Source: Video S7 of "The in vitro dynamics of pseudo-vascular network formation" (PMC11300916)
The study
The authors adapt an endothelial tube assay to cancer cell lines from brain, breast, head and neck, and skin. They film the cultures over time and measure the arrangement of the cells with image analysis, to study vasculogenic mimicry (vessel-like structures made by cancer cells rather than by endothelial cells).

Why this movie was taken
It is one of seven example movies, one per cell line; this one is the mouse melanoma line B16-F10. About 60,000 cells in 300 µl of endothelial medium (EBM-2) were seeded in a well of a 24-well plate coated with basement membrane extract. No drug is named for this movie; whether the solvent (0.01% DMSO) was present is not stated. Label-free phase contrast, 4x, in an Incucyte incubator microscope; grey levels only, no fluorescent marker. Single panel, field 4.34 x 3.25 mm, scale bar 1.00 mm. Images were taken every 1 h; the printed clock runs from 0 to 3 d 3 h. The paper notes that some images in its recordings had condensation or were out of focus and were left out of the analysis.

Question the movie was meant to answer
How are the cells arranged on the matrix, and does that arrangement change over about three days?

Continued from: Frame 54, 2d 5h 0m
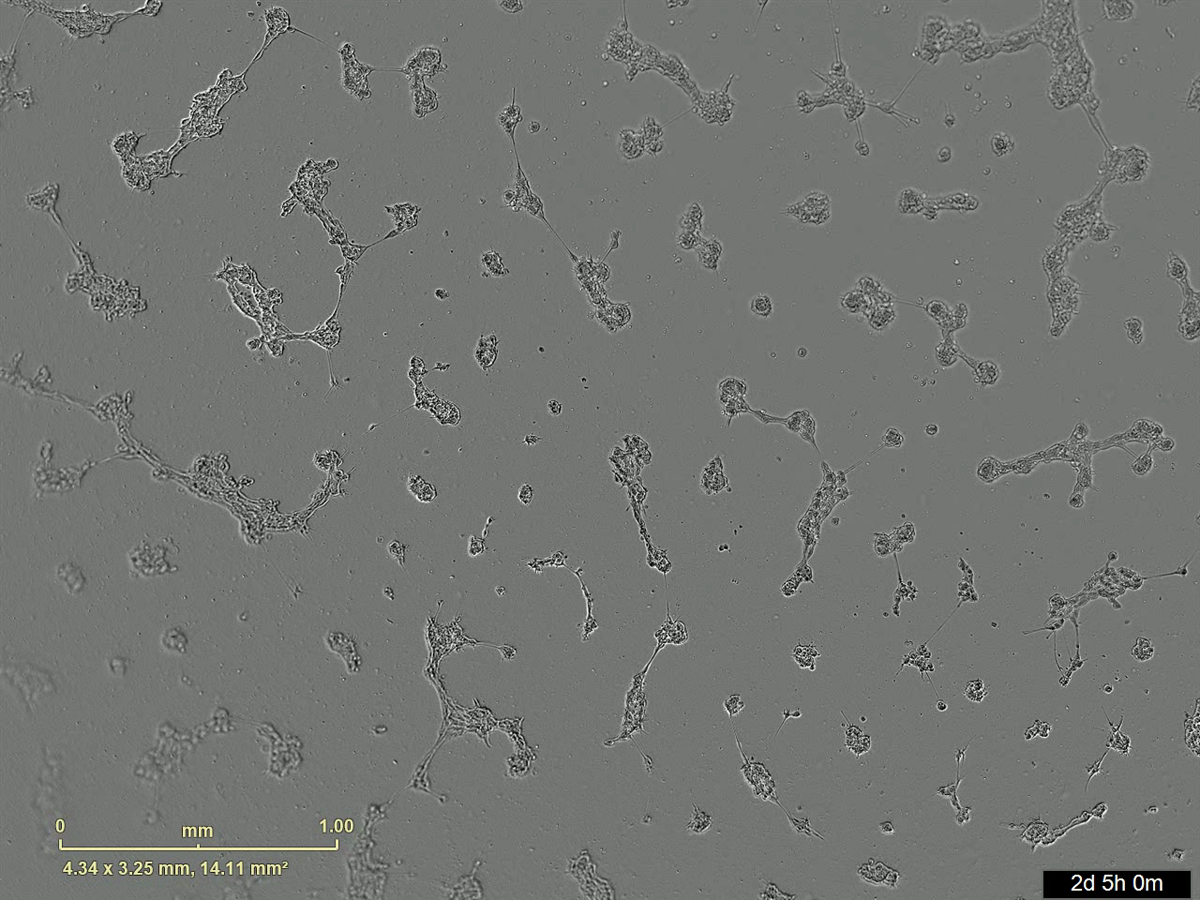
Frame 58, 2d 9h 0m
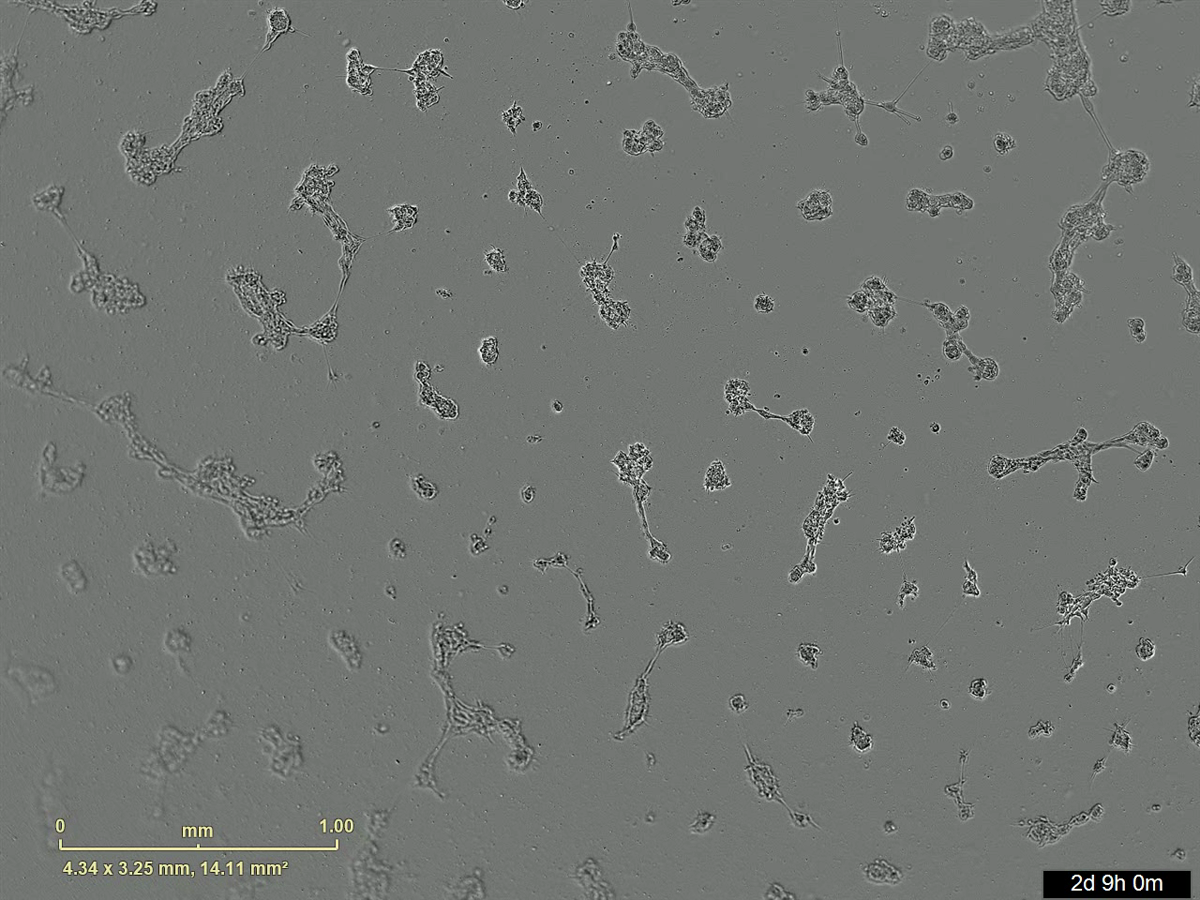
The melanoma network is breaking up further as its cells withdraw into compact islands. Left of mid-field, a small upper cluster, a spindle-shaped group and a lobed cluster had formed one chain. The strand into the lobed cluster weakens from about 55 h, and by 57 h only a faint trace of it remains in sharp focus and the groups have rounded. The bridged pair in mid-field holds, and has drawn slightly closer, but the cluster at one end is now clearly parted from the long cord it headed, so this link has outlasted the older cord beside it.

Just left of that pair, another cord draws most of its cells to its ends, leaving a thin waist, and loses the fine strand below it. Several small star-shaped clusters also pull in their protrusions. Contractile pull and cohesion probably still exceed grip on the gel, although medium depletion or declining cell health could weaken adhesion. Thick cords persist and gaps stay empty. Blurring on the denser side prevents judging protrusions there.

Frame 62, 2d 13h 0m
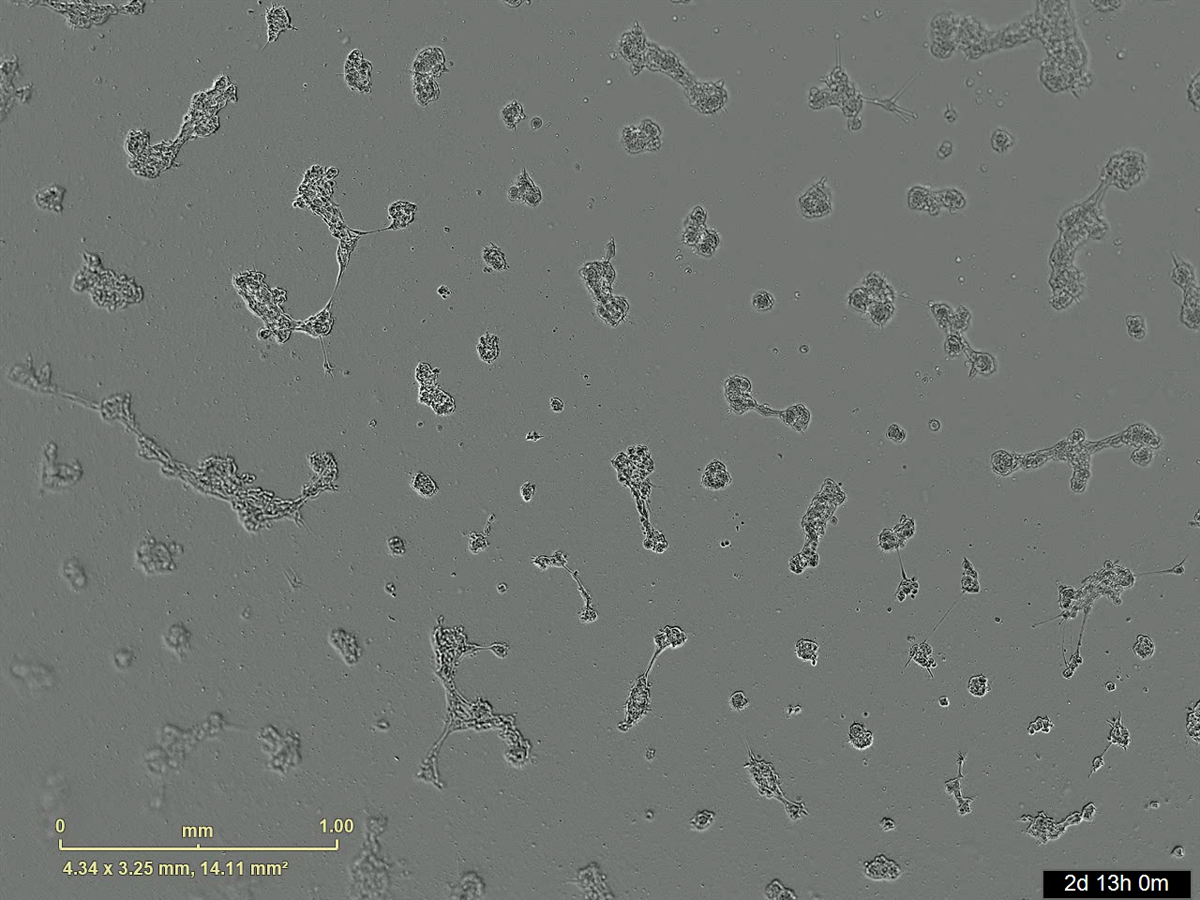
The melanoma cells are still drawing into compact islands, although several fine, older links hold. Near the upper left, two clusters joined by a tapered process at 57 h are separate from 58 h and are rounded by 61 h. Farther down that side, a small cluster also loses its tether to a larger one by about 59 h. Such retraction fits contractile pull and cohesion exceeding grip on the gel.

Nearby, a star-shaped cluster keeps its thin process to the curved cord, and right of the long cord two small pairs stay joined by straight filaments. These links were already present at 54–56 h and only faded with focus around 58 h, so they are surviving tethers rather than new contacts. The bridged pair in mid-field holds and draws closer, from about 255 to 230 µm between centres. To its left, the thin-waisted cord has shortened and its waist thickened, suggesting contraction drew cells back rather than severing it.

Gaps remain empty, so outgrowth still does not rebuild the network. Smoother outlines toward the right reflect defocus, leaving an apparent strand loss there uncertain.

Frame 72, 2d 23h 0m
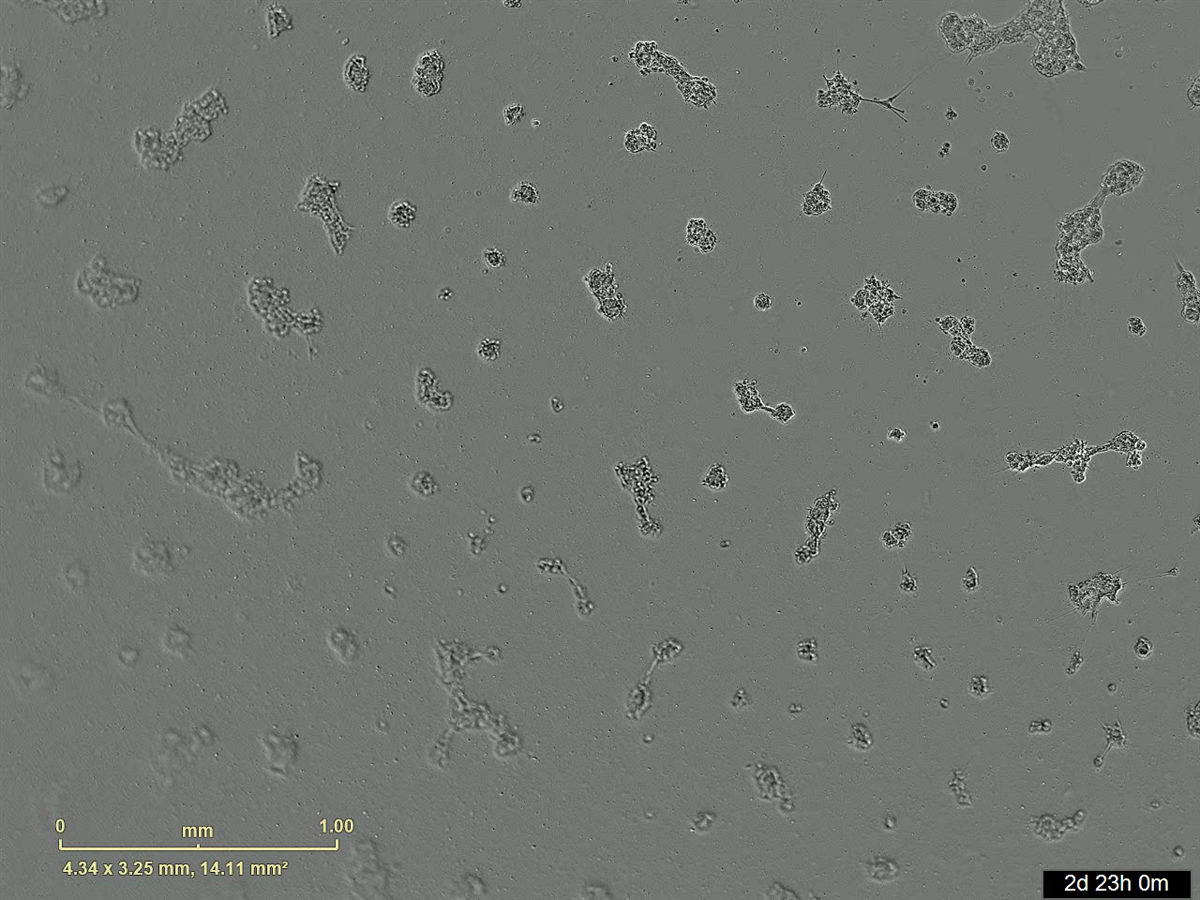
The melanoma cells are losing many of their remaining fine tethers and settling into isolated, compact islands. In the curved cord at upper left, the long strand between the two larger clusters holds until 65 h but has parted by 66 h. Each side keeps a tapered stump that later shortens, the recoil expected of a link under tension. The star-shaped cluster beside it loses its process and rounds up. Right of mid-field, one straight filament comes free at its lower end at about 64 h, and its stump shortens over the next few hours; the filament of the other pair still holds at 70 h, but shorter. A larger cluster's long leg thins to a fine process without parting from the small group below it.

Contraction does not always sever a link: the bridged pair in mid-field has drawn together from about 230 to 146 µm between centres by 70 h, and the thin-waisted cord has shortened again. Probably more cells share the load there. Gaps remain empty. Defocus at lower left prevents judging protrusions or cell health there.

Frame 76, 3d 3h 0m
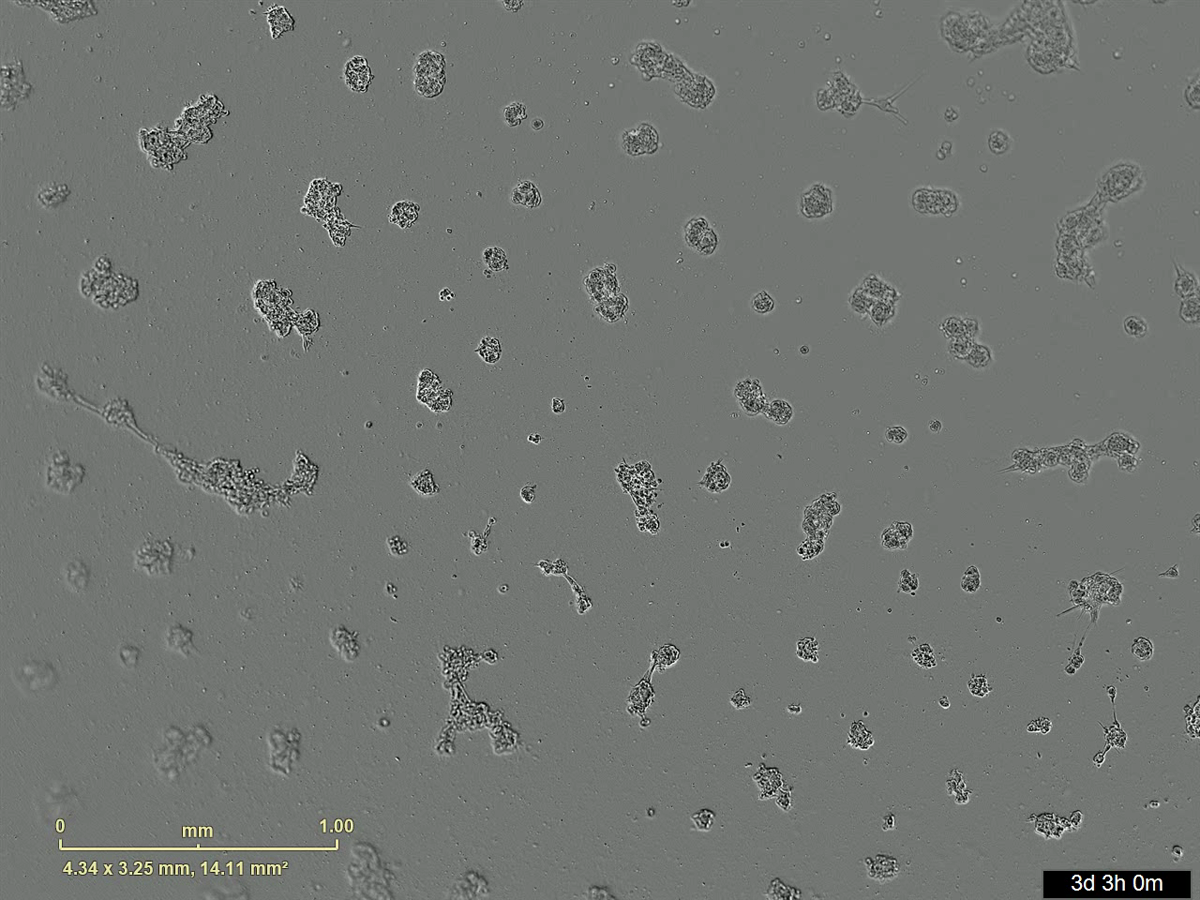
The melanoma cells have nearly settled into isolated islands, with little rearrangement over these last four hours. Near mid-field, two clusters joined by a short neck now almost touch, their centres about 110 µm apart, which fits contraction drawing a surviving link in, though softer focus widens their outlines. The long tapered cord toward the lower left persists, probably because its cells still share tension and grip. A larger cluster toward the lower right also keeps its fine process down to a small group, so a few tethers survive to the end. Smoother outlines toward the upper right are defocus.

Overall, the cells assembled an incomplete network within hours, held it until about the end of the first day, then lost loops and links through the second and mostly collapsed into islands. Probably cohesion and contraction outlasted matrix grip. Growth never filled the gaps, and no lumen was demonstrated.

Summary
B16-F10 melanoma cells assemble by gripping the soft matrix, extending protrusions and probably pulling with actomyosin on the gel and one another. Condensation hid them at 0 h; by 1 h they were attached, many star-shaped and mostly scattered. By 3 h they formed short chains, and by 6–11 h a branching, incomplete network, with loops mostly about 100–230 µm across inside where cells were dense. Until about 21 h most main cords kept their places and loops were both gained and lost. From about 22–28 h loss led: in the better-focused part, enclosed spaces roughly halved by 27 h, and almost none remained after 42 h. Files of cells thinned to fine strands, and the strands then parted, one below the mid-field loop at about 39 h, others through 50–66 h. Clusters compacted and withdrew protrusions. By 75 h mostly isolated, rounded islands remained, with a few cords and tethers. Contraction and cohesion probably outlasted matrix grip, although matrix degradation, medium depletion or declining health could contribute. Growth never visibly filled the gaps.

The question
The movie answers clearly at the level of overall pattern: the arrangement changes from scattered cells (1 h) to a partial network (6–21 h), then to a simplifying, breaking network (about 25–53 h), then to compact islands (75 h). The network is therefore transient. In the companion example movies, 4T1 cells were already islands by 23 h while U87MG cells still had hubs joined by cords at 48 h, so persistence seems to differ between lines, though each is one field. The answer is partial for detail. The starting arrangement is unreadable at 0 h, and focus shifts from hour to hour, so fine links vanish and reappear; only losses seen in matching focus count. The cords resemble an endothelial tube assay in layout, but phase contrast at 4x shows no lumen, so vessel-like function is not demonstrated. Cause is also untested.

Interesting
1. Many islands stay close to earlier junctions or clusters; one small cluster near mid-field moves less than about 40 µm from 29 to 75 h. Collapse therefore looks local, not whole-gel shrinkage. Fairly sure; beads in the gel would map deformation.

2. Some links sever and leave stumps that shorten (64–70 h), whereas one mid-field link, visible as a thin process by about 31 h and later a file of cells, shortened instead, drawing its clusters from about 300 µm apart at 38 h to 110 µm at 75 h. Link thickness may decide the outcome by sharing tension. Moderately sure of the pattern, less of the cause; test with laser cutting, a myosin inhibitor such as blebbistatin, and link width measured against survival.

3. Cell-covered area falls despite B16-F10's usually fast growth: outlines including halos cover about 53% of the better-focused part at 1 h, 45% at 21 h, 35% at 30 h, 20% at 49 h and 15% at 72 h. Cells may stack into spheroids, stop dividing or die. Sure of compaction, unsure of cell number; test with nuclear and death reporters, confocal stacks and medium replacement.

